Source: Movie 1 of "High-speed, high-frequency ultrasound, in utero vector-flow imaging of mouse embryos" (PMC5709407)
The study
The authors test whether fast plane-wave ultrasound (18-MHz linear array) can map blood flow in mouse embryos inside the anaesthetised mother, using conventional Doppler processing and multi-angle vector-flow processing.

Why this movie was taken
It shows the conventional processing of one acquisition from an E16.5 Swiss Webster embryo, in a plane containing liver and umbilical cord (neither labelled in the frames). Top left: grayscale B-mode; the yellow box, in the liver, is the region used for the spectrogram. Top right: speckle left after clutter filtering, meant to isolate moving blood. Bottom left: Doppler spectrogram of the box (Hz against time, bar 100 ms); the yellow line marks the current time. Bottom right: colour-coded axial velocity over B-mode (red/yellow positive, blue/cyan negative, ±4.3 cm/s, the aliasing limit); sideways flow is not measured. Effective rate 2 kHz; acquisition 515 ms, so playback is greatly slowed. The line is already past the spectrogram's left edge in the first frame. Probe hand-held. Scale bars 2 mm.

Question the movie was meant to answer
Where is blood flow detected in this plane, and how do its axial direction and speed vary over the recording?

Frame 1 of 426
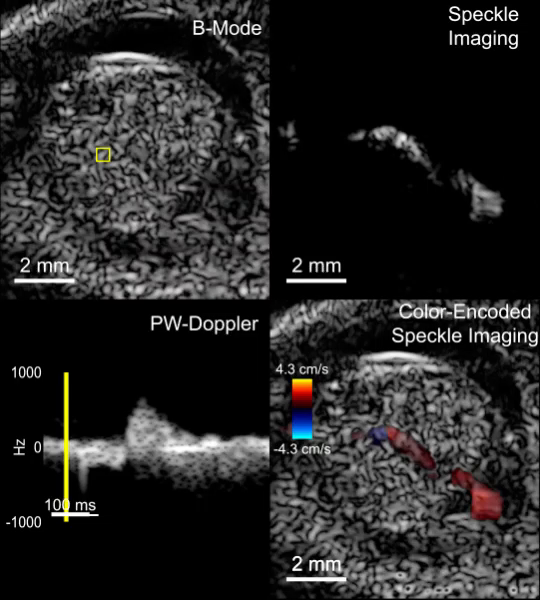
This is the circulation of a late-gestation mouse embryo, still supplied by its placenta. In the mammalian fetus, the umbilical vein carries oxygenated blood to the liver, where some perfuses the tissue and some bypasses it through the ductus venosus toward the heart; umbilical arteries return blood to the placenta. Arterial flow pulses with ventricular ejection, while veins near the heart can slow or reverse as the atria contract. The recording asks where blood moves in this slice and how its axial velocity changes over half a second.

Now, blood is moving through an arched vessel segment within the body and a broader patch beyond its deeper end, possibly umbilical cord. Both carry mostly modest positive velocities, but the arch has a short negative stretch at its shallow end. One stream bending over a crest would change sign this way without reversing, so two opposed flows need not be present. The gap between segments may be sideways, slow or out-of-plane flow.

The liver sample lies just deeper than that negative stretch and shows no clear speckle; its spectrum hugs zero at the cursor. The trace, already drawn in full, shows a brief negative spike and then a positive surge to roughly 600 Hz still to come, so this is a low-flow moment at that site.

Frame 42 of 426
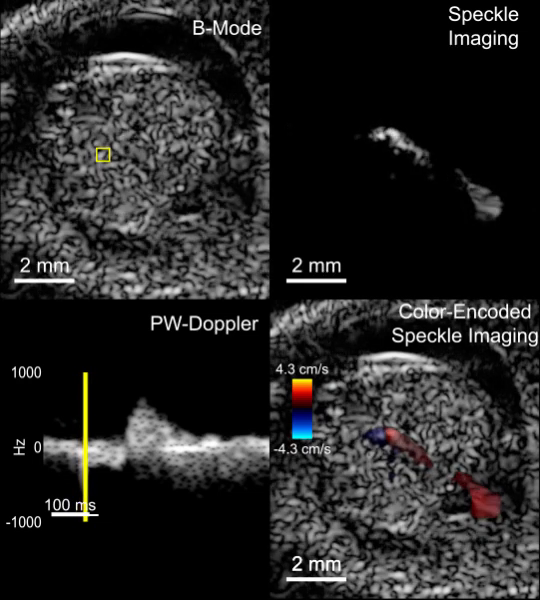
The liver sample has gone from near-zero flow into a brief negative event over a little more than 40 ms. The cursor has just passed the narrow spike, which extends to roughly −600 Hz for only 10–20 ms. At about the same moment, a few faint negative flecks appear in the liver just deeper than the arch and beside the box, so nearby blood may be sharing in a short reversal. Atrial contraction could send such a pulse back through hepatic veins, but with only one spike and no cardiac timing that remains a guess. A small tissue jerk could also produce it, since the body surface leaked briefly through the filter earlier in this interval.

The larger vessels do not follow that spike. The arch keeps its negative shallow end and positive deeper limb at much the same speed, which fits a single bending stream; arrows in the paper's vector-flow movie of this plane likewise run from the outer patch up the arch and over the crest. The outer patch stays positive and slows only slightly. The detected outlines thin somewhat, and the gap between them widens.

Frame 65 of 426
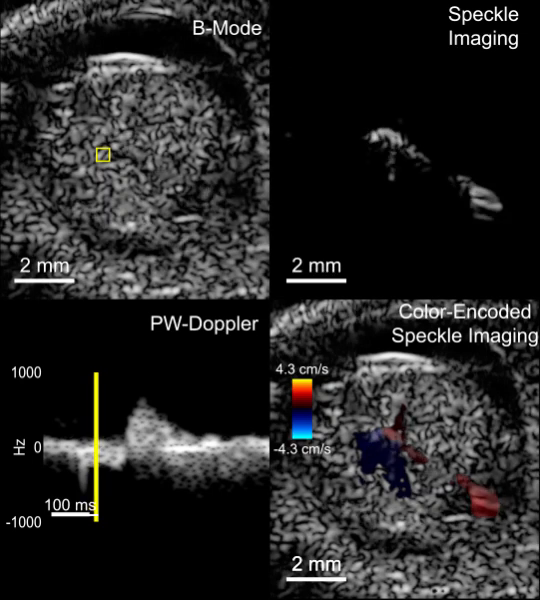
The liver around the sample site now moves slowly in the negative direction, and this outlasts the spike. Over about 25 ms the few flecks below the arch merge into a broad patch that takes in the sampled spot and then extends deeper. The spectrum has dropped back to a band from about zero to −250 Hz, roughly 1 cm/s at most. This weakens my idea of a reversal confined to the spike.

The patch has little clear speckle of its own yet, but the speckle view trails the velocity map by some 15 ms or more, so this says little about whether blood or tissue is moving. A beaded strand descending from the crest is brighter and is probably a real branch, while a thin positive spur appears on the shallow side. The crest therefore looks like a junction on the arch. Positive means toward the probe, as the arrows of the vector-flow movie confirm, so blood rises along the deeper limb and leaves the crest in both directions, as an umbilical vein supplying liver branches would do.

The change is not purely local: the arch's positive crest slows by about a third, and the outer patch, still positive, also slows a little. Incoming flow may be meeting a higher pressure downstream.

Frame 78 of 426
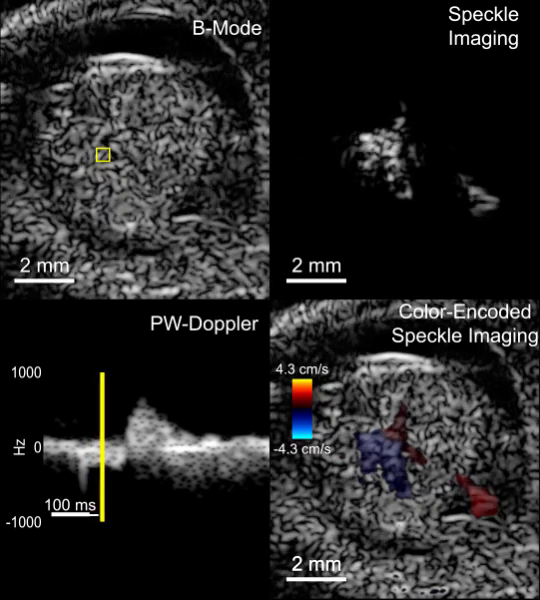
Slow negative flow persists in the liver below the arch without speeding up, while inflow through the arch weakens. Over about 15 ms, speckle spreads from the crest down the beaded strand and then packs the space between, including the sampled spot. The negative patch had much the same outline beforehand, and the sampled spectrum stays between about zero and −250 Hz. The new speckle is therefore probably the later-running filtered view catching up with the map, not a fresh increase in flow.

Its arrival within the same outline still shows scatterers moving there, and the local, branching shape fits blood in a broad vein or cluster of liver vessels, though pulsating tissue could contribute. The positive spur on the shallow side also gains speckle, so blood continues to leave the crest both ways.

The arch's positive crest slows further, to less than half its opening speed, and the outer patch also slows while staying positive. Blood thus moves out into the branches as the incoming stream slackens, as back pressure from the heart could cause. All this precedes the spectrogram's positive surge by about 50 ms; whether they belong to one venous cycle is unclear.

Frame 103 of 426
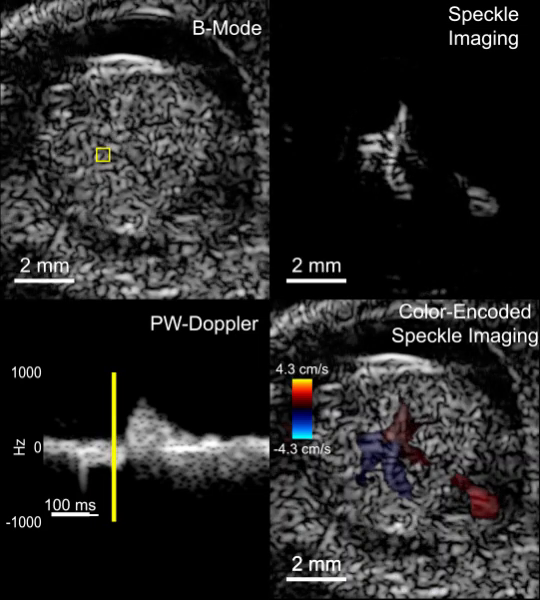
The liver's negative flow is settling into distinct branches while its speed hardly changes. Over about 26 ms, the packed speckle below the crest thins and the broad patch divides into a limb reaching the sampled site and a deeper descending strand. The sampled spectrum stays mainly between zero and −250 Hz, so fewer echoes pass the filter without clear slowing.

On the shallow side, the positive spur widens and brightens into a continuous vessel joined to the positive deeper limb. This strengthens the junction reading: with positive toward the probe, blood rising along that limb could feed both the spur and the descending branches, as in an umbilical vein dividing within the liver. The broad patch in my last note was probably neighbouring branches blurred together, perhaps with pulsating tissue.

The outer patch stays positive but becomes rounder, and the arch's crest remains slow. Background echoes have also shifted, so movement through the slice could explain some of these shape changes. The positive surge remains about 25 ms ahead.

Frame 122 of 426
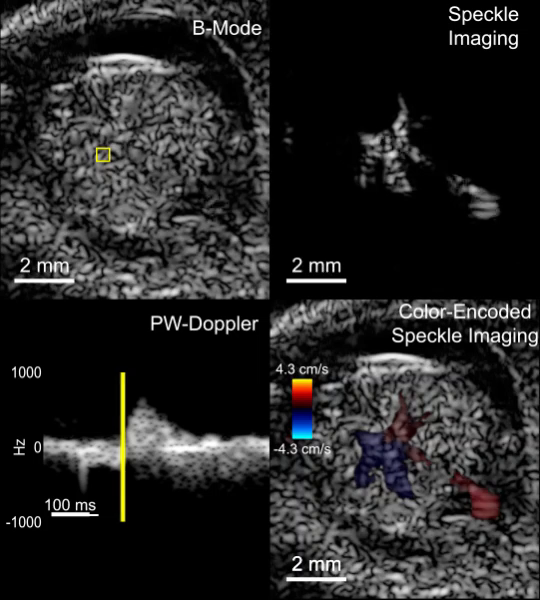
Blood in the liver keeps descending, and the sampled site has not yet reversed. Over about 20 ms the two negative limbs widen and merge again below the crest, with speckle now extending down both. The "settling" into distinct branches in my last note was therefore brief. The sampled spectrum stays mostly between zero and −250 Hz, so the larger area again means more detectable moving blood, not clearly faster flow. Opposed flows remain side by side at the crest, where the positive spur narrows and its faint side twig becomes clearer. This still fits a dividing vessel, perhaps an umbilical vein feeding liver branches, although small shifts of the slice could also reshape it.

The outer patch stays positive and shows no matching pulse, though it now runs about a third slower than at the start. The cursor is now within roughly 10 ms of the positive surge, while the sampled spot still lies in negative flow. If the surge is local blood flow, direction there must switch abruptly, which would argue against simple steady supply through that branch.

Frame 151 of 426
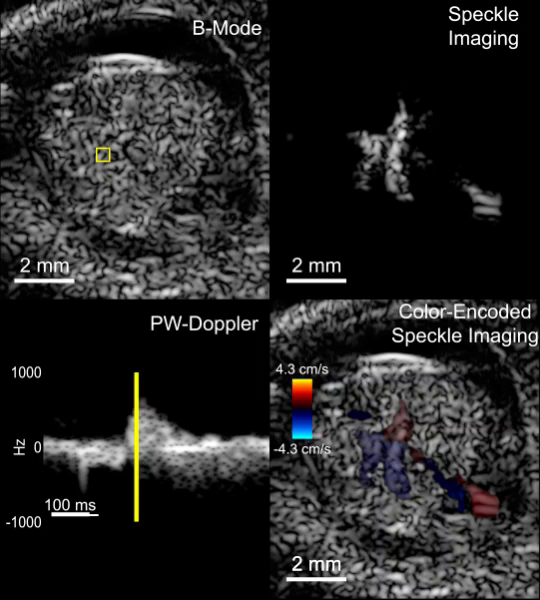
The sampled spectrum enters its positive surge, yet the mapped liver flow there has not reversed. Over about 30 ms the cursor crosses the steep rise and nears the roughly 600 Hz peak, while both liver limbs stay negative but pale toward zero. The two displays probably differ in timing: the earlier negative phase also reached the map some 15 ms after the spectrum. A delayed local reversal is therefore likely, although the surge spectrum spans both signs and could mix opposed streams near the junction.

The two limbs separate again as the deeper one becomes a continuous strand, while the positive limb joining the crest shrinks to a fragment.

Late in the surge, a negative streak appears beside the outer patch and within about 10 ms extends back through the gap toward the arch; the patch itself stays positive and is at its slowest. Arrows in the vector-flow movie run deeper and outward along such a path, opposite to the rising outer stream, so an umbilical artery carrying a new pulse beside the vein is the best fit. A separate negative fleck, shallow to the liver limbs, switches on at the same moment and may be another artery. Neither has clear speckle yet, but the speckle view lags, so this does not favour tissue motion.

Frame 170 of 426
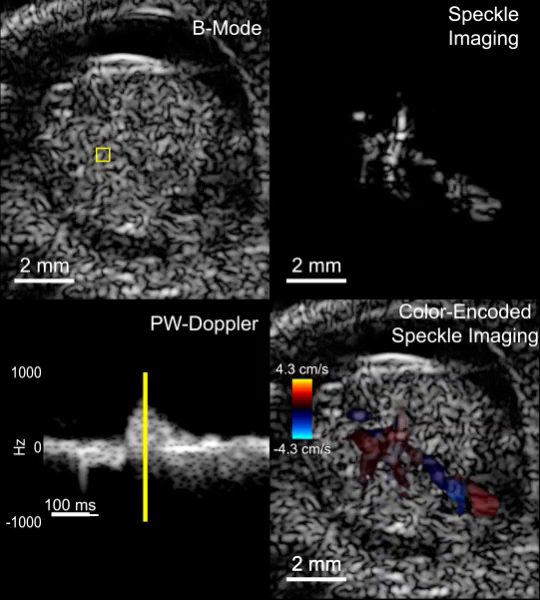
The liver flow does reverse: over about 20 ms both descending limbs go from negative to slow positive, starting near the crest at the top of the sampled limb and spreading deeper, with the deeper strand last and still mixed. The map trails the spectrum by roughly 30 ms, probably through averaging. The sampled spectrum, just past its peak, still spans both signs, which fits the low mean speed on the map. Liver speckle thins as the sign changes, as expected if mean velocity passes through zero.

Meanwhile the negative streak beside the outer patch speeds up and gains speckle along its length, so moving blood is now much more likely there than tissue motion. The fleck shallow to the limbs gains speckle at the same time. Beside persistent positive flow, the streak resembles an umbilical artery pulsing next to its vein. On the map it began about 10–15 ms before the sampled spot reversed, so one ventricular contraction may drive both: ejection into the artery, and suction that draws blood from the liver back toward the junction. Tissue movement could still contribute to the liver's reversal.

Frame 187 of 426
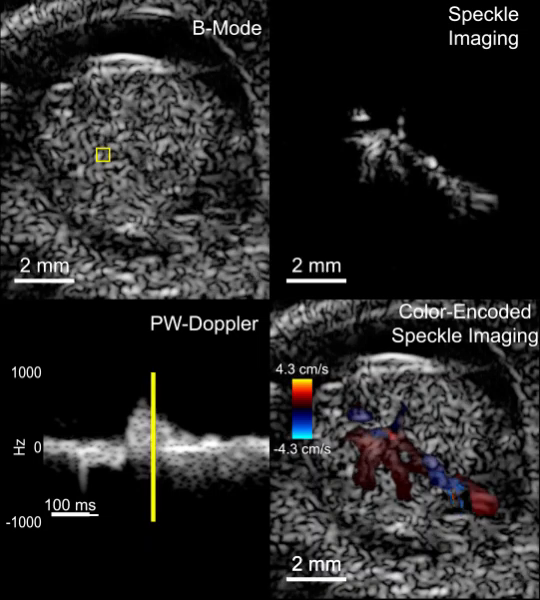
The liver's reversal is now complete, and it spreads across a connected set of vessels. Over about 18 ms the deeper strand joins the sampled limb in slow positive flow, while the short spur above the crest changes from positive to weakly negative. All branches that carried blood away from the crest now carry it toward the crest. Speckle in the limbs first thins further and then refills near the crest, as expected if flow passed through zero and resumed the other way. Opposite sign changes on the two sides of the crest argue against the whole liver simply shifting, though squeezed or pulsating tissue could still contribute.

This weakens my umbilical-vein supply idea for these branches: to-and-fro flow better suits veins exposed to cardiac pressure. In adult hepatic veins, atrial contraction pushes blood back toward the liver and ventricular systole draws it out (PMC11576717), the same order as here, but the vessels remain unidentified. The sampled spectrum is already falling from its peak, so the map still lags.

The negative streak stays fast at its deeper end, where a few positive specks suggest aliasing beyond 4.3 cm/s. Its outer neighbour remains positive and begins to speed up again, as does the arch's crest, still compatible with an umbilical vein beside its artery.

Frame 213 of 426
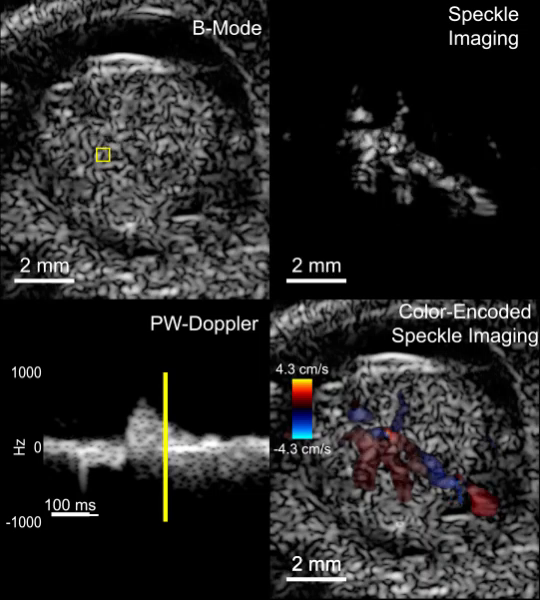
The liver vessels hold their reversed flow alongside a sustained negative streak. Over about 27 ms both limbs stay slowly positive with little change in outline or speed, and speckle refills them, so the reversal is a sustained phase lasting tens of milliseconds. The sampled spectrum's upper edge keeps falling, yet it still spans both signs, consistent with a low mean velocity or opposed streams. The spur above the crest stays negative and lengthens, so blood still converges on this junction, while the positive spot beside the crest speeds up.

The negative streak toward the outer patch loses its fastest values and most suspected aliased specks at its deep end only. Its main stretch keeps its speed or quickens slightly and stays continuous, as does the negative fleck shallow to the limbs. A pulse that holds rather than collapses fits continuing arterial outflow to the placenta during ventricular ejection and after it. The neighbouring outer stream stays positive and keeps gaining speed, so the presumed vein is itself gently pulsatile.

Late in the interval, scattered flecks pass the filter outside these vessels and a new deep reflector appears, so tissue or slice movement may contribute to the spur's growth.

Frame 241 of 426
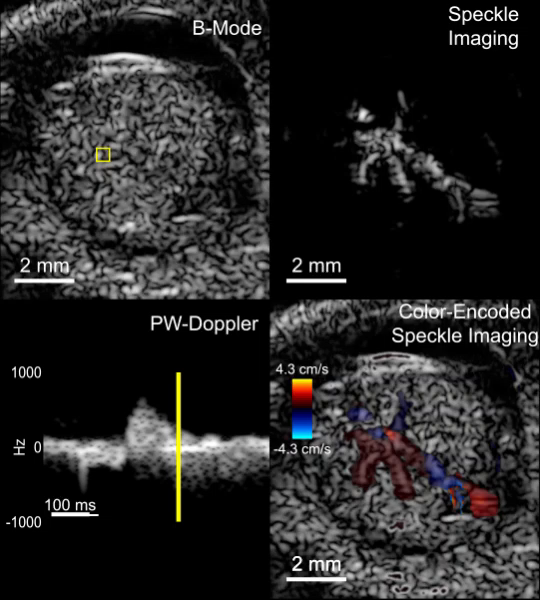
The liver's reversed flow holds its direction and is only beginning to ease. Over about 30 ms the sampled limb slows slightly while the deeper limb keeps its speed, and their speckle sharpens into a clean fork below the crest. The sampled spectrum's positive edge has fallen to about 200 Hz, while fainter negative frequencies persist, so mean flow there is probably close to zero. The spur above stays negative, and the small fast positive spot beside the crest persists.

Beside the outer patch, the streak holds its speed over most of its length, but its deepest end turns fast again late in the interval. Closely interleaved positive and negative stripes there, with a new downward tongue of speckle, suggest aliasing. Only about 55 ms have passed since the earlier peak, probably too soon for another heartbeat, and the upper streak does not accelerate. A curved umbilical artery segment moving into the slice, or turning toward the beam axis, is more likely. Body-surface and deep reflectors also leak through the filter, supporting some tissue motion. The outer patch stays positive and continues to speed up.

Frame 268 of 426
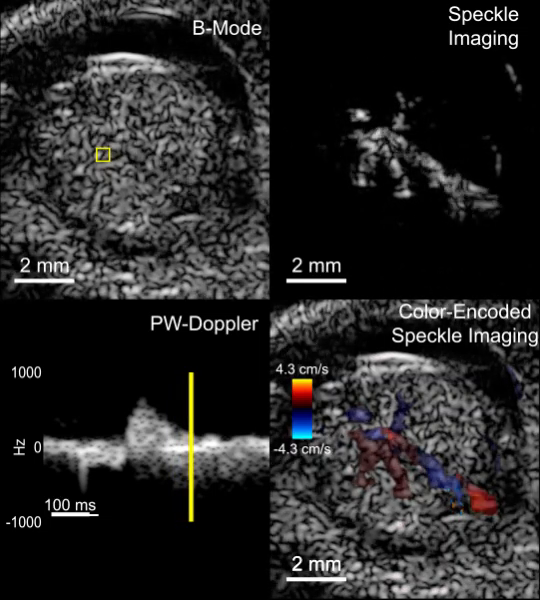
The liver is nearing the end of its reversed phase. Over about 30 ms both limbs stay weakly positive, but they slow and narrow and their speckle breaks up from a clean fork into patches, as expected when blood slows and fewer echoes pass the filter. The sampled spectrum agrees: its strongest signal lies near zero, with a weak positive edge and a fainter negative spread. The map has not yet turned negative there, perhaps because of its lag. At the crest, the opposed positive and negative spots persist, so flow there has not stopped.

Beside the outer patch, the deepest end of the streak loses most of its interleaved fast stripes, while the streak stays moderately negative. The surface and deep-reflector leakage fades over the same period, and a bright deep echo dims. This supports my view that tissue or slice motion, rather than a second heartbeat, brought in that fast segment. The outer patch stays positive; it shortens but has regained the speed it had at the start, as a venous stream would after a passing rise in downstream pressure.

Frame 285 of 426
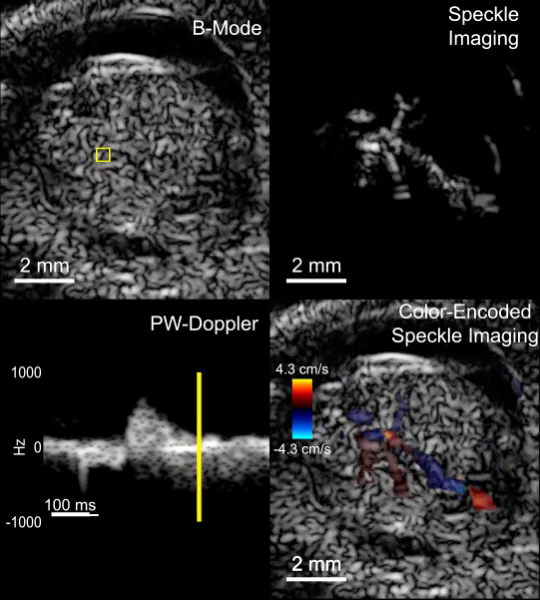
Blood in the liver limbs lingers in its slow positive phase and has not yet turned back. Over about 18 ms both limbs stay weakly positive. The sampled limb frays into short pieces, while the deeper limb survives as a narrow strand. At the cursor, the sampled spectrum is strongest at or just above zero, with a fainter negative spread. That agrees with the map's weak positive flow, so I no longer need the map's lag to explain why it has not turned negative.

At the crest, by contrast, the small positive spot speeds up toward the 4.3 cm/s limit beside its negative neighbour. Blood there accelerates while the limbs fade, so it is probably a separate or narrower stream. A ductus venosus-like jet is one guess; a vessel turning toward the beam is another.

The negative streak loses its last aliased-looking specks but keeps a fast deep end, so no second arterial pulse is evident. The outer patch stays positive and fast in what remains, but its detected area shrinks by about a third, more likely drift of the slice than slowing of its blood.

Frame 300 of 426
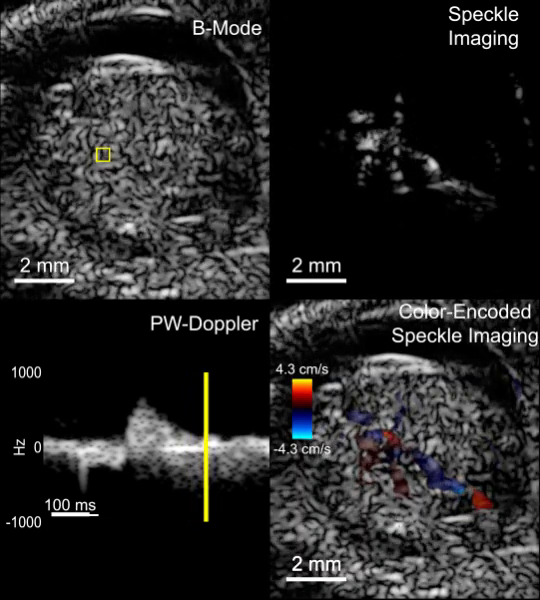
Slow positive flow in the liver is breaking up, and part of it may be starting to turn back. Over about 16 ms both limbs stay mostly weakly positive, but their speckle breaks into beads and the deeper limb separates from the crest, where a small negative patch now occupies its upper end. The earlier reversal also began near the crest, so this could be the first return toward negative flow, although a neighbouring vessel entering the slice would look similar. The sampled spectrum allows either: it is strongest near zero, with a broad, weaker negative spread.

The fast positive spot beside the crest persists but eases from its peak. The acceleration in my last note was therefore brief and adds little support for a ductus venosus-like jet.

The streak keeps its moderate negative flow and faster deep end, while the outer patch stays positive but narrows. Deep reflectors brighten at the same time, so slice or tissue motion could explain the narrowing, and no new arterial pulse is evident.

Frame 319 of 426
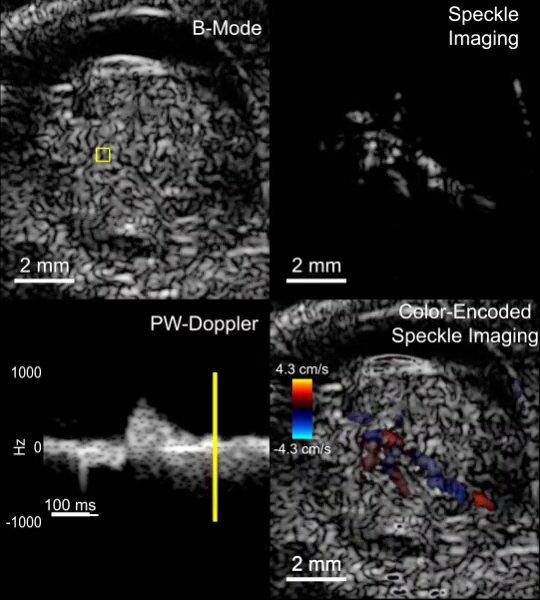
Slow positive flow persists in much of the liver, but a negative stream is gaining ground at its upper end. Over about 20 ms the negative patch between the crest and the deeper limb lengthens and pushes the limb's positive part deeper, while the negative spot at the crest also strengthens. This supports my suggestion that flow is starting to turn back near the crest. It is not a general reversal, because the sampled limb stays weakly positive, although shorter and more beaded. The sampled spectrum remains strongest near zero with a broad, weaker negative spread, so mean flow there is probably small.

The patch also approaches the upper end of the negative streak, so it could instead be part of that vessel entering the slice. Surface and deep reflectors leak through the filter late in the interval, making some motion likely.

The streak slows along its length, as does the negative fleck shallow to the limbs, so the presumed arterial pulse is running down. The spur above the crest also fades. The outer patch stays positive but smaller; no new arterial pulse appears.

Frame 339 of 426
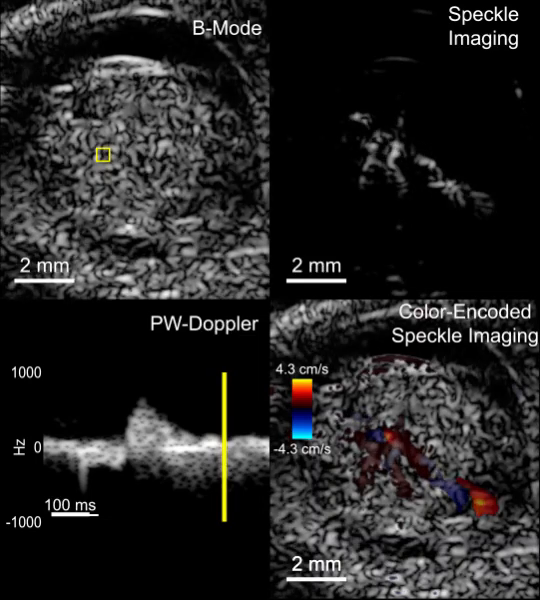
Flow toward positive values is regaining the vessel between the crest and the outer patch, so the turn back toward negative flow suggested in my last two notes has not developed. Over about 21 ms, weak positive flow appears beside the crest and spreads deeper, replacing the upper negative streak and leaving its middle and deep stretches. The negative fleck shallow to the limbs dies out at the same time as the upper streak, just as they began together, so both probably carried the same pulse. The negative patch beside the deeper liver limb shrinks, and both limbs stay weakly positive with fuller speckle. The sampled spectrum remains strongest near zero.

The outer patch more than doubles its detected area and is fastest at its centre. The returning limb resembles the arch's positive deeper limb at the start. If the streak is arterial, its fading late in the cycle could let neighbouring venous flow dominate the map again. However, body-surface leakage grows over the same period and is itself weakly positive. Tissue motion could therefore bias slow regions positive or bring another vessel into the slice, although it explains the fast outer centre less readily.

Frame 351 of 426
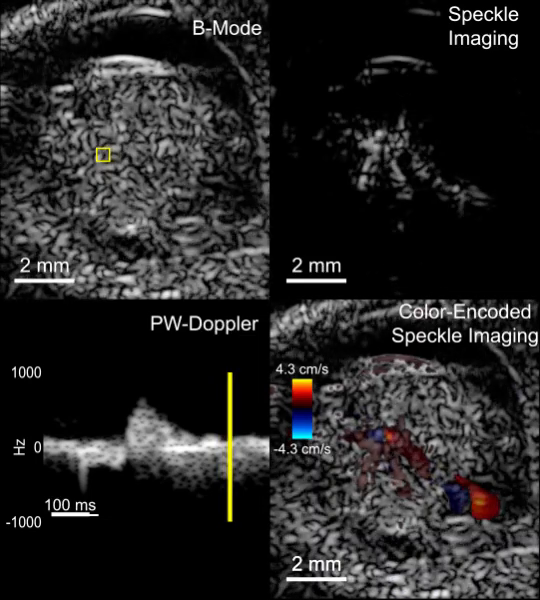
Weak positive flow now occupies nearly all the connected liver vessels, while the negative streak shrinks toward the presumed cord. Over about 13 ms, the last negative patch beside the deeper liver limb fades and both limbs join the crest in slow positive flow. The small fast positive spot and its negative neighbour persist there, and the sampled spectrum stays strongest near zero.

The streak loses its middle stretch, leaving a compact negative patch against the outer positive one, which broadens toward the surface and stays fast at its centre. These opposed neighbours still fit an umbilical artery and vein, with weakening arterial flow dropping out of the map first. The reopened gap could also be a segment running sideways or leaving the slice.

Body-surface leakage strengthens as liver speckle becomes fuller and more scattered, so tissue motion probably adds to the weak positive signal. The filling is therefore poor evidence of faster liver flow, and no new arterial pulse is evident.

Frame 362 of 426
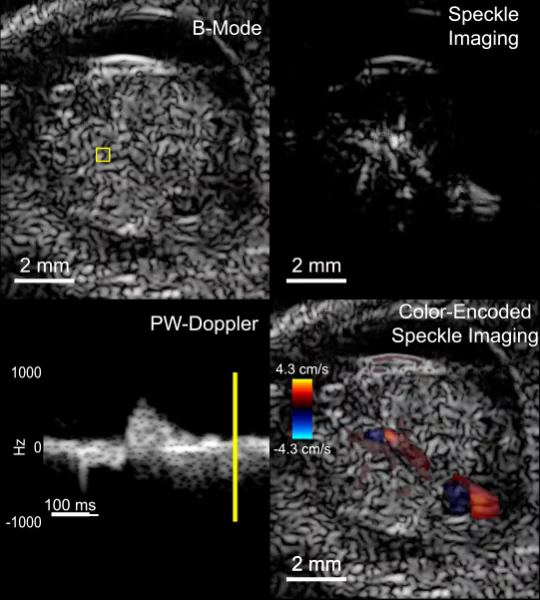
The slow positive flow in the two liver limbs is dying away, leaving the main arch as the liver-side vessel that still moves blood clearly. Over about 12 ms both limbs fade from the map to faint fragments. Some speckle remains along them, but the speckle view trails the map, so this need not mean blood still moves there. The sampled spectrum stays strongest near zero. This supports my view that the recent filling was not faster flow. The arch keeps its fast positive spot, negative neighbour and positive deeper limb, much like the start of the recording. A new cardiac cycle could restore that pattern, but the spectrum shows no second negative spike before the recording ends.

In the presumed cord, the opposed patches persist: the negative one keeps its area at a low, steady speed, and the positive centre slows a little. Their speckle brightens clearly, probably the delayed counterpart of the map's recent broadening of both patches and not a new arterial surge. Surface leakage persists, so motion still contributes.

